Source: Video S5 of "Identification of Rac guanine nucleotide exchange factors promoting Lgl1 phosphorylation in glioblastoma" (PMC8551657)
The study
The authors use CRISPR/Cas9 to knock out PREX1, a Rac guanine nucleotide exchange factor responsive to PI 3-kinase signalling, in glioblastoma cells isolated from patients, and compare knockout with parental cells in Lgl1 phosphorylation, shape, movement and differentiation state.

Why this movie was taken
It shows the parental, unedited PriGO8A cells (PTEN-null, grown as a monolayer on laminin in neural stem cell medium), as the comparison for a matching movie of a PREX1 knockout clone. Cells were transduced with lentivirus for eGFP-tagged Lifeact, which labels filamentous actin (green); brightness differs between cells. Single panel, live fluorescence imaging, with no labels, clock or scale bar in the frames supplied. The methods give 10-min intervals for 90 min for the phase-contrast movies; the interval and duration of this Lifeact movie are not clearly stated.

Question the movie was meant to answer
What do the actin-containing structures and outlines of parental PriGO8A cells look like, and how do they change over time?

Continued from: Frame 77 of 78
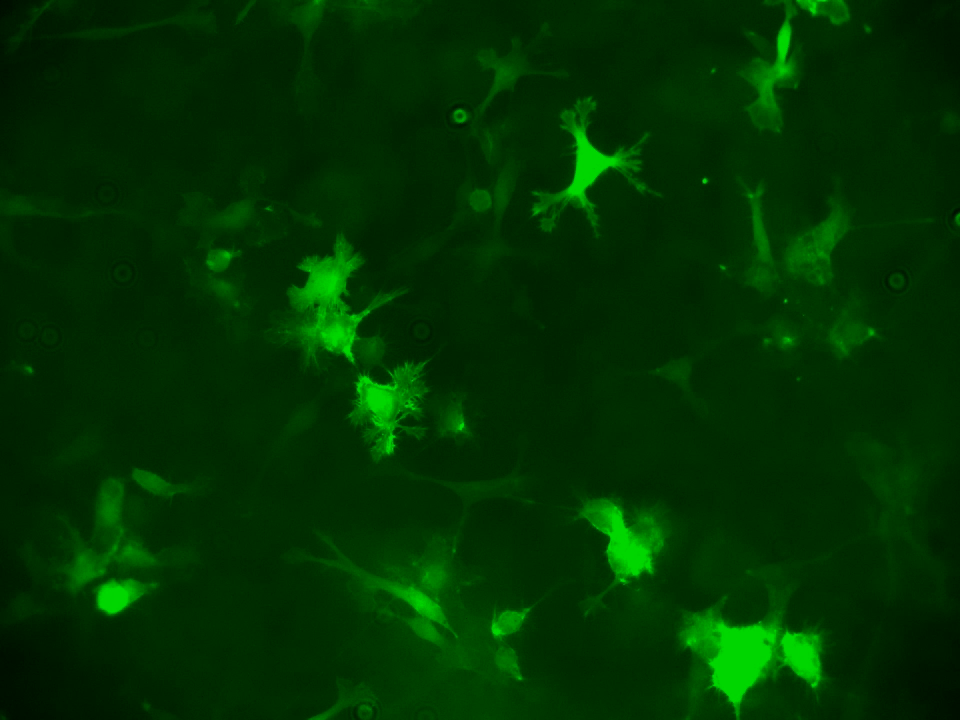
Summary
These PTEN-null glioblastoma cells continually rebuild filamentous actin; the brightest mostly stay in place while some rounded or slender neighbours travel. Branched networks, probably Rac-driven, would build sheets and fans; bundles form spikes; myosin contraction probably retracts processes and rounds bodies. Lifeact reports only the filaments. Changes arrive every six frames, giving 13 time points. The phase movie of these cells holds its exposures the same way, so if its 10-min interval applies, this movie spans about 2 h.

At frame 1, spiky, multi-armed, sheet-bearing and slender cells coexist. By frame 13 slender cells retract and the lower-left cell loses its tail; by frame 19 its body moves up a narrow neck and a tapered cell's body jumps along its process and rounds, later reaching the multi-armed cell (frames 31–37). The compact chain cell re-spreads at frames 19–25. By frame 37 trailing threads are lost and the lower-left cell has regained spikes. By frame 49 a beaded link between the ragged bright cell and its spindle neighbour is gone. The spiky cell's bundles become webbed lobes at frame 55 and bundles again by frame 67; by frame 73 its upper process is a bushy fan. The multi-armed body stays put throughout.

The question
Parental PriGO8A cells have irregular, varied outlines with several actin structures, often within one cell: filopodia-like spikes, toothed fans, ruffled sheets, long spike-studded processes and thin threads (frames 1, 18, 37). Over time these extend, retract and interconvert, while bodies round and re-spread (frames 13, 25, 37, 55, 67, 73). The spiky, multi-armed and ragged bright bodies end within one body width of their start; the lower-left body moves four to five diameters, mostly by frame 37.

The movie answers the question clearly for shape and slow remodelling. It answers only partly for dynamics: held exposures hide fast filopodial and ruffle movement, rates depend on an assumed interval, and saturated or dim cells lose detail. It cannot show PREX1's role by itself. Earlier work found that PREX1 knockdown reduces PriGO8A motility (PMC5352422), but knockout cells in the matching movie also bear spikes and long processes, so a difference in actin form needs counting.

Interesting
1. The multi-armed cell remodels its tips while its body barely moves (frames 1–77). Opposed adhesions may balance tension, with actin form set at each tip. The behaviour is clear; the mechanism is a guess. Severing one arm by laser, or imaging paxillin with a Rac biosensor, would test it.

2. The lower-left cell rounds and jumps forward (frames 13, 19, 25), regains spikes (frames 31–37), then rounds again by frame 55 and stays compact without visibly dividing. A tapered cell also jumps and rounds (frame 19). This could be contraction-driven, jump-like movement. I am fairly confident the first rounding reversed, less so that the spiky piece is the cell's own leading end. Blebbistatin with membrane and nuclear labels would test both.

3. The ragged cell, perhaps two touching cells, and the spindle stay in contact until a drawn-out, beaded link is lost (frames 43–49); a faint thread then reappears (frame 55) and the ragged cell extends toward the spindle again (frames 67–73). Tension-driven breakage seems likelier than lasting repulsion, but this is one pair. Glioblastoma cells elsewhere form tumour microtubes; whether this link is related is speculative. Faster membrane imaging, dye transfer and laser cutting would help.

